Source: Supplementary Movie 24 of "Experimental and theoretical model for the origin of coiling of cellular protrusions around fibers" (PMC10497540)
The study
The authors combine a computer model of a membrane vesicle on an adhesive fibre with live 3D imaging of cells on thin suspended fibres, to study how the leading edges of cell protrusions move on fibres of different size, cross-section and adhesiveness.

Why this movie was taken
It belongs to the experiments that vary adhesion by changing the fibronectin coating on the fibres. The cells are mouse muscle myoblasts (C2C12) on polystyrene fibres. The paper cites this movie for low or absent fibronectin; which of these is shown, and the fibre diameter, are not stated. The single greyscale panel is unlabelled; it is most likely the green actin channel (GFP actin; the methods describe a LifeAct-GFP construct), brighter where there is more actin. Imaging was by dual-view light-sheet microscopy (diSPIM) at 37 °C. The file has 120 frames; the study used intervals of 1.5, 2.5 or 3.5 s, but the one used here is not given. No clock or scale bar is printed.

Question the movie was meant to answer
How do the protrusion and its membrane ruffles move on a fibre when the adhesive coating is reduced or left out?

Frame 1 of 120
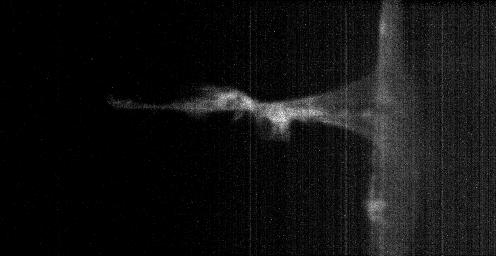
A C2C12 myoblast is sending a protrusion out from its body along a suspended fibre, which is itself unseen because the contrast most likely comes from labelled actin. The dim, elongated cell body probably lies along a thicker fibre that crosses the thin one. From its edge the protrusion leaves as a broad triangular base, narrows, and continues as a thin, faint process toward the tip, a shape that suggests membrane under tension drawn onto the fibre.

In migrating cells generally, branched actin growing against the membrane pushes the leading edge forward, while integrins bound to fibronectin hold the network so that this push becomes advance. Sheets that fail to anchor tend to lift, fold and sweep back as ruffles, and on fibres such sheets can also wrap or coil around the axis. With little or no fibronectin, the experiment asks whether the protrusion can still advance and how its ruffles then move.

Here, actin is concentrated in two patches midway along the protrusion rather than at its tip. They bulge from opposite sides, and the one nearer the cell body carries a frayed flap projecting off the axis. These are probably ruffles, perhaps partly wrapped around the fibre; one frame cannot show whether they rotate or travel, or whether the tip is advancing.

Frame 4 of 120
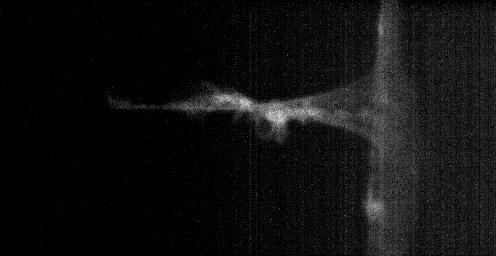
The ruffles are reshaping within seconds while the protrusion itself stays put: three frame intervals, roughly 5 to 10 s at the study's possible rates. The flap nearer the cell body changes from a squared, frayed projection to a rounder one, with a faint rim curving around a dimmer centre on its tipward side. This probably means the free sheet is curling or cupping, so its edge looks bright where actin-rich membrane is seen edge-on. A rotating sheet could look similar in projection.

The patch nearer the tip flattens against the axis and a faint wisp splays from its outer edge, consistent with a ruffle folding down or turning partly out of view. Neither patch travels clearly along the fibre.

The tip neither advances nor retracts measurably, and the triangular base keeps its outline. Actin-driven membrane movement is therefore not producing net extension here, as expected if sheets are poorly anchored, although the interval is too short to show that adhesion is limiting.

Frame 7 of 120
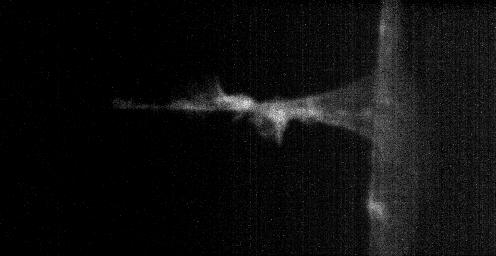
The ruffles are folding or gathering into narrow points, while the protrusion still gains no length. The flap nearer the cell body keeps its reach away from the fibre but loses width, tapering from a broad lobe to a spike. A sheet folding on itself or turning edge-on would do this; so would its actin drawing together into a filopodium-like bundle, and projection cannot separate these. Beside it, the rim briefly closes around a dim centre before blurring again, which supports a cupped or curled sheet, though nothing shows it sealing into a vesicle.

The tipward ruffle raises a similar sharp spike on the opposite side, as actin signal below it becomes more compact. Its earlier splayed wisp was therefore more likely the start of this projection than a ruffle folding away.

Both ruffles stay near their places along the fibre. The upturned tip flattens, with at most slight retraction, so actin remodelling remains uncoupled from advance.

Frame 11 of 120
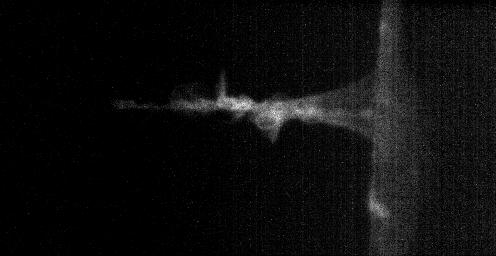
The two ruffles are now diverging in form, while the protrusion still gains no length over these four intervals (about 6 to 14 s). The spike on the tipward ruffle lengthens by roughly half, straightens and swings from leaning tipward to standing nearly perpendicular to the fibre. Growth of a stiff, filopodium-like actin bundle would explain this, but so would a sheet turning edge-on as it sweeps round the fibre. The haze on its tipward side thins as the spike sharpens, which fits the sheet explanation. A very faint rounded veil then appears there, perhaps thin, actin-poor membrane spreading or turning into view.

Nearer the cell body, the spike leans tipward and blends with the cupped membrane beside it into one broader triangular flap. The earlier spike was therefore probably the actin-rich edge or fold of that sheet, rather than an independent bundle.

Both ruffles keep their bases in place, so this is local swinging and refolding, with no clear travel along the fibre or full rotation around it.

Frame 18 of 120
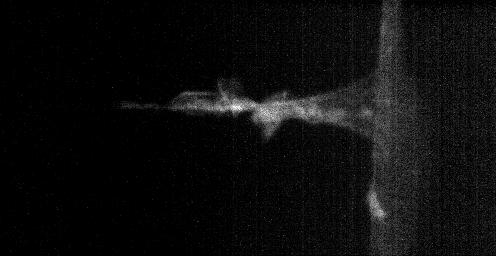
The tipward ruffle is unfurling into a sheet over these seven intervals (about 10 to 25 s). Its spike loses its sharp outline and fans out toward the cell body into a dim, broad veil, while its tipward margin stays brighter and tilts toward the tip. This weakens the filopodium-like reading: the spike was more likely a folded or edge-on sheet that has opened or turned broadside, spreading its actin signal over a wider area.

Farther tipward, the faint rounded veil sinks toward the fibre and gains a thin bright rim running nearly parallel to it. This membrane is probably folding over or wrapping, with its edge seen edge-on, although new actin assembly at the edge could also brighten it.

The ruffle nearer the cell body keeps its triangular flap and raises a small pointed projection on the opposite side. That could be a new ruffle or part of the same sheet curving around the fibre. The tip still does not advance.

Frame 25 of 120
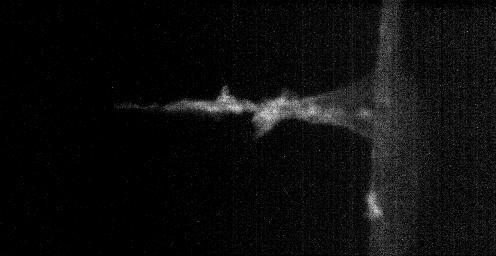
The tipward sheets are collapsing onto the fibre over these seven intervals (about 10 to 25 s). The veil nearest the tip closes down steadily: its bright rim sinks until it merges with the axis, removing the dim gap beneath it. This supports the earlier folding or wrapping reading over simple actin assembly at a stationary edge. As it flattens, the thickened, actin-rich stretch reaches slightly farther along the thin process, so the folding membrane probably spreads a little tipward. The tip itself shows no clear advance beyond its faint, fluctuating signal.

The neighbouring fanned ruffle loses its broad veil early, then remains as a short, narrow point. It has probably folded, retracted or turned edge-on, so its unfurling was brief.

Nearer the cell body, the larger flap survives but swings its point tipward while its base stays put, and the small opposite projection becomes blunter. Such pivoting fits a free sheet sweeping about an anchored base, but neither side's change establishes coiling around the fibre.

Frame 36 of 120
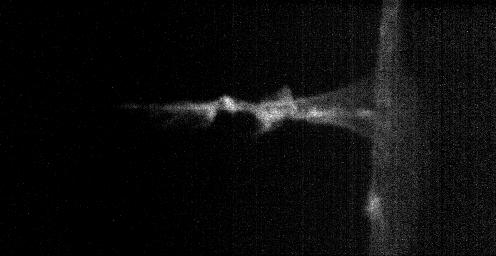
Membrane is now shifting from one side of the fibre to the other, the best evidence so far that the sheets wrap around it. Over these 11 intervals (about 17 to 39 s), the tipward ruffle's point shortens into a compact, actin-rich knob. Just tipward, on the opposite side, a faint veil emerges and lengthens steadily. It ends as a broad, dim sheet with a brighter margin toward the cell body, while the thickened stretch beside it slims. The sheet that collapsed earlier has therefore probably swept around the fibre and reopened, although a new ruffle forming as the old one folded would look similar.

The ruffle nearer the cell body shows a milder exchange: its large flap narrows at the point, while the opposite projection grows taller and sharper. This favours one sheet curving around the fibre, but a single projection cannot prove full coiling.

The tip still gains no length, so this sideways motion remains uncoupled from advance.

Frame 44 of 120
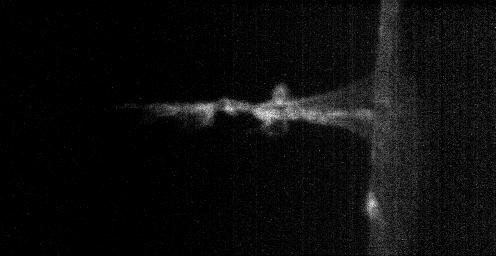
The protrusion is moving actin outward, toward but not to its tip, while its ruffles keep exchanging membrane across the fibre, over these eight intervals (about 12 to 28 s). The opened veil persists and deepens near its cell-body end. Farther out, part of its rim draws in toward the fibre and a faint slanted rib reaches tipward. Beside it the axial actin signal roughly doubles, and the actin-rich stretch lengthens by about 4% of the protrusion. Sheet membrane settling onto the fibre, local actin assembly or both would explain this. The thin process beyond it grows fainter instead of advancing.

The compact knob sinks into the axis while a small, thin point emerges briefly on its opposite side. This fits a folded sheet slipping around the fibre, although the knob's actin may be disassembling as a separate protrusion forms.

In the ruffle nearer the cell body, the upper projection grows, then rounds into a lobe displaced slightly tipward. The opposite flap loses its tipward point and opens toward the cell body as a dim, curved veil. These opposing shifts fit a sheet twisting around the fibre, but could be two independent ruffles.

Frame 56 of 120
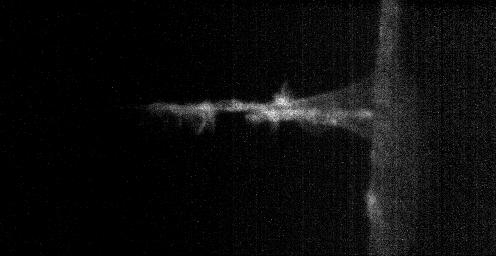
The sheets are drawing in on both sides of the fibre near the cell body, while the tip loses nearly all its remaining actin signal, over these 12 intervals (about 18 to 42 s). The rounded lobe shrinks to a thin spike on an actin-rich base. Opposite it, the curved veil closes its dim centre, sharpens to a point, then thins to a thread and finally a stub. This simultaneous loss weakens the earlier suggestion that membrane passes from one side to the other; two sheets folding separately fits at least as well. The spikes may be folds or actin bundles exposed as the surrounding sheet withdraws.

The thin outer process, fading since the start, now has about a tenth of its starting signal, and its detectable end lies about 4% of the protrusion's length closer to the cell body than at the interval's start. The tip has retracted, or its actin has disassembled and left membrane too poor in actin to see. The thickened stretch behind it holds its ground.

A blunt shoulder extends late from the inner ruffle a short way tipward beside the axis. The tipward flap splits into slanted prongs, with finer bristles beyond, suggesting actin ribs or pleats within a thinning sheet. The mid-axis knob flattens further.

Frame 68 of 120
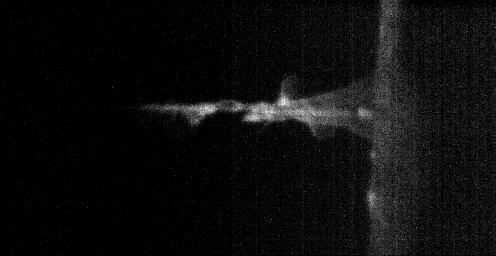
The protrusion starts a new ruffle on its triangular base, which had been smooth until now. Over these 12 intervals (about 18 to 42 s), faint membrane on the base's lower edge grows steadily into a pointed flap with a sharper tipward margin. The old stub fades separately, closer to the tip, so this is more likely fresh actin-driven outgrowth than that sheet sliding back, although membrane turning into view could contribute.

On the opposite side, the spike first lengthens, then its end opens toward the cell body into a dim veil while its actin-rich foot stays put. This favours a folded sheet reopening over a stable filopodium-like bundle.

The tipward prongs merge into one shrinking flap, and the finer bristles vanish, so those pleats were short-lived. The shoulder beside the axis sharpens into a tongue pointing tipward, with little further reach. Ruffling now involves more of the protrusion, yet the tip still does not clearly advance.

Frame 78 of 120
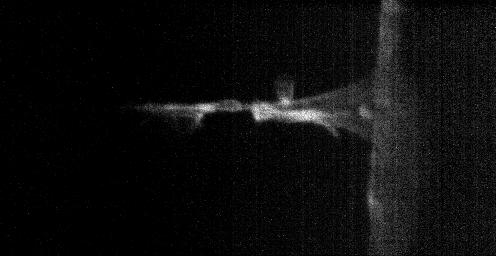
The new ruffle on the triangular base is sweeping back toward the cell body and folding down over these 10 intervals (about 15 to 35 s). Its pointed flap leans bodyward, narrows early to a thin spike, and shifts its attachment the same way, the clearest travel along the protrusion so far. Ruffles elsewhere commonly move rearward as poorly anchored sheets ride retrograde actin flow; that probably applies here. Actin signal meanwhile builds steadily in a band along the adjoining axis, consistent with the sheet folding onto the fibre, although local assembly or contraction could also concentrate it.

The tongue pulls back early into a blunt, squared end, so its tipward reach was not stable.

On the opposite side, the veil broadens over its fixed actin-rich foot and gains two brighter margins around a dim centre, suggesting a cupped sheet. The tipward flap also reopens, spreading a faint veil toward the tip from a sharper bodyward margin. Beyond it, actin begins to return to the faded outer process: its detectable end and the actin-rich stretch each reach tipward again by about 3% of the protrusion's length, which could be regrowth or actin refilling existing membrane.

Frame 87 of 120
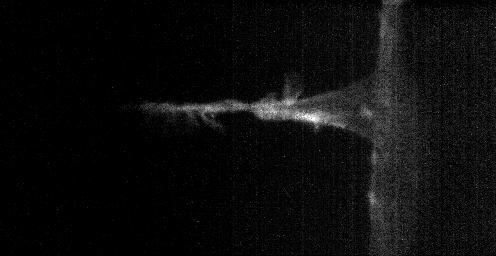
The tipward sheet's bodyward margin is swinging back toward the cell body over these nine intervals (about 14 to 32 s). It draws out into a thin spike that passes from tipward-leaning through perpendicular to bodyward-leaning, while its foot barely moves. The sweep is steady, as expected for a free edge pulled back about an anchored base, probably by retrograde actin flow, although rotation around the fibre could project similarly. By the end it frays beside finer slanted bristles in the veil: pleats or actin ribs like those seen before, so this pattern recurs.

On the triangular base, the backswept ruffle finishes folding away. The adjoining actin band narrows into a compact focus, and a tiny new projection emerges there, suggesting local assembly or contraction.

The blunt end of the retracted tongue softens as a low, faint veil rises opposite, possibly membrane wrapping over. The cupped sheet tilts bodyward, its actin-rich foot dims and its outer edge splits. The tip still does not advance clearly.

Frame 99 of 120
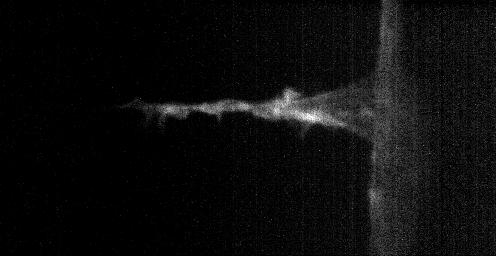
The sheets along the protrusion are collapsing back onto the fibre over these 12 intervals (about 18 to 42 s), while small actin structures appear nearer the tip. The bodyward spike first opens into a narrow loop around a dim centre, which supports a folded sheet over a single bundle, then shortens steadily to a stub. Its tipward neighbour forms a cup-like flap from the bristled veil and also sinks. The adjoining axis thickens as they shrink, so their membrane and actin probably fold onto the fibre, although some actin may disassemble.

The sheet opposite drops faster: its tall veil crumples midway into a compact, actin-rich knob, probably by folding.

On the triangular base, the tiny projection grows into a thin spike and shifts tipward by about 5% of the protrusion's length, more than half the distance of the earlier backward sweep, so rearward travel is not uniform. A small peak and fine bristles emerge close to the tip. The outer process there roughly doubles its actin signal, and its faint end reaches slightly tipward, so actin is being rebuilt, delivered or both where it had been lost.

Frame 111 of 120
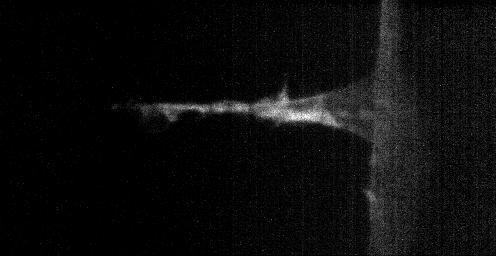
The protrusion regains an actin-filled tip over these 12 intervals (about 18 to 42 s). The faint end lengthens by about 3% of the protrusion and becomes more distinct, reaching about as far as when the movie began. Renewed extension or actin refilling membrane that never left would both fit.

Nearer the cell body, the compact knob narrows to a blunt column, then steadily lengthens and sharpens into a spike over a fixed base. Its actin was therefore not simply lost in the earlier collapse. A folded sheet drawn edge-on or new filopodium-like growth would both fit.

Across from it, the thin spike on the triangular base flattens into the edge within the first few intervals. The actin focus there then broadens toward the tip, while an existing arm toward the cell body thickens, suggesting the folded sheet settles along the base, perhaps with added local assembly.

Near the tip, the bristles give way to a pointed flap, and a faint rounded veil with a thin rim opens on its tipward side, another cycle of folding and unfurling. Actin along the narrow process behind it breaks into a row of beads. A small actin-rich point also sharpens at the cell body's edge, so ruffling is not confined to the protrusion.

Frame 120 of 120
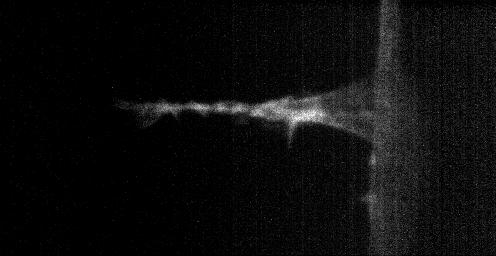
Membrane appears to be swinging around the fibre, the clearest such exchange in the movie, over these nine intervals (about 14 to 32 s). The spike that grew from the knob leans toward the cell body and shrinks steadily to a nub. Meanwhile, at nearly the same place along the protrusion, a dim tipward-leaning point emerges opposite, then lengthens, straightens and sharpens. The two also shift toward the cell body by similar amounts. This matched loss, gain and drift revives the idea of one sheet rotating around the fibre, although two independent ruffles remain possible. The neighbouring actin band shortens from its bodyward end toward the new spike's foot, consistent with actin contracting or being redistributed there.

Near the tip, the rounded veil folds into a slanted triangular flap and the pointed flap beside it shrinks, as the cycle repeats.

Across the whole movie (about 3 to 7 min), the tip loses most of its actin signal, then largely recovers it without net advance. The actin-rich stretch behind it nevertheless creeps tipward by about 13% of the protrusion's length. Poor anchorage could explain ruffles that fold and sweep without extending the tip, but without a coated fibre for comparison, this movie alone cannot show that adhesion is limiting.

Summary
The myoblast holds a tapered protrusion on a suspended fibre while actin-rich membrane sheets repeatedly unfold, narrow to spikes and settle back along it. Branched actin probably pushes these sheets out; weak integrin anchorage and retrograde actin flow would let them fold and sweep. Times below span the study's possible frame intervals.

Two mid-protrusion ruffles reshape from the start. The tipward ruffle briefly fans into a veil (frame 18, about 26–60 s), then collapses, and a sheet opens on the opposite side by frame 36 (about 53–123 s). A new ruffle grows on the triangular base by frame 68 (about 100–235 s), then sweeps toward the cell body and folds down as actin concentrates beside it. From frame 99 (about 147–343 s), bristles and then flaps form closer to the tip. At the end (about 3–7 min), a spike shrinks as another lengthens opposite it.

Two slower changes run beneath the ruffling. The thin tip loses about nine-tenths of its actin signal by frame 56, its detectable end withdrawing by about 11% of the protrusion's length, then regains much of both by frames 111–120. Meanwhile the actin-rich stretch behind it creeps tipward by about 13% of that length. Apart from its ruffles, the base keeps its outline.

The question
The movie answers partly. With fibronectin reduced or absent, ruffles stay active and actin shifts outward along the existing process, but the tip makes no net advance: it fades back, then returns to about where it began. With only actin labelled, true retraction and regrowth cannot be told from actin leaving and refilling a thin membrane. Most ruffles pivot or fold over nearly fixed bases. Ruffle travel is limited and mixed: bodyward on the triangular base (frames 68–78), then tipward over more than half that distance (87–99). Exchanges across the fibre (25–36 and 111–120) suggest wrapping, as is known for protrusions of cells on coated suspended fibres (PMC9982589), but no sheet is followed through a full turn, and frames 44–56 fit separate ruffles. Without a matched coated fibre, known coating and timing, or further cells, the movie cannot show that low adhesion causes this behaviour.

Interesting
A narrow waist persists between the two main ruffle zones, distinct from frame 18 onward (18, 44, 87, 120). It could be a local attachment or a tension-set boundary between the triangular base and the fibre-wrapped process. I am confident it persists, but not of its cause. Paxillin and membrane labels, followed by laser cutting beside it, would test this.

The actin signal along the outer process becomes beaded from about frame 103 and stays so to the end. Collapsed sheets, coils seen in projection or membrane pearling could explain it. I am confident of the beading; coils are a guess. Rotated 3D views with a membrane dye would separate these.

An actin focus stays near the same place on the cell body's edge, dimming from a patch to a small point (frames 1–120). It may be a lasting ruffling or adhesion site, or a stalled protrusion. I am sure it persists, unsure of its identity. Imaging paxillin, and inhibiting Arp2/3, would help distinguish adhesion from branched-actin ruffling.

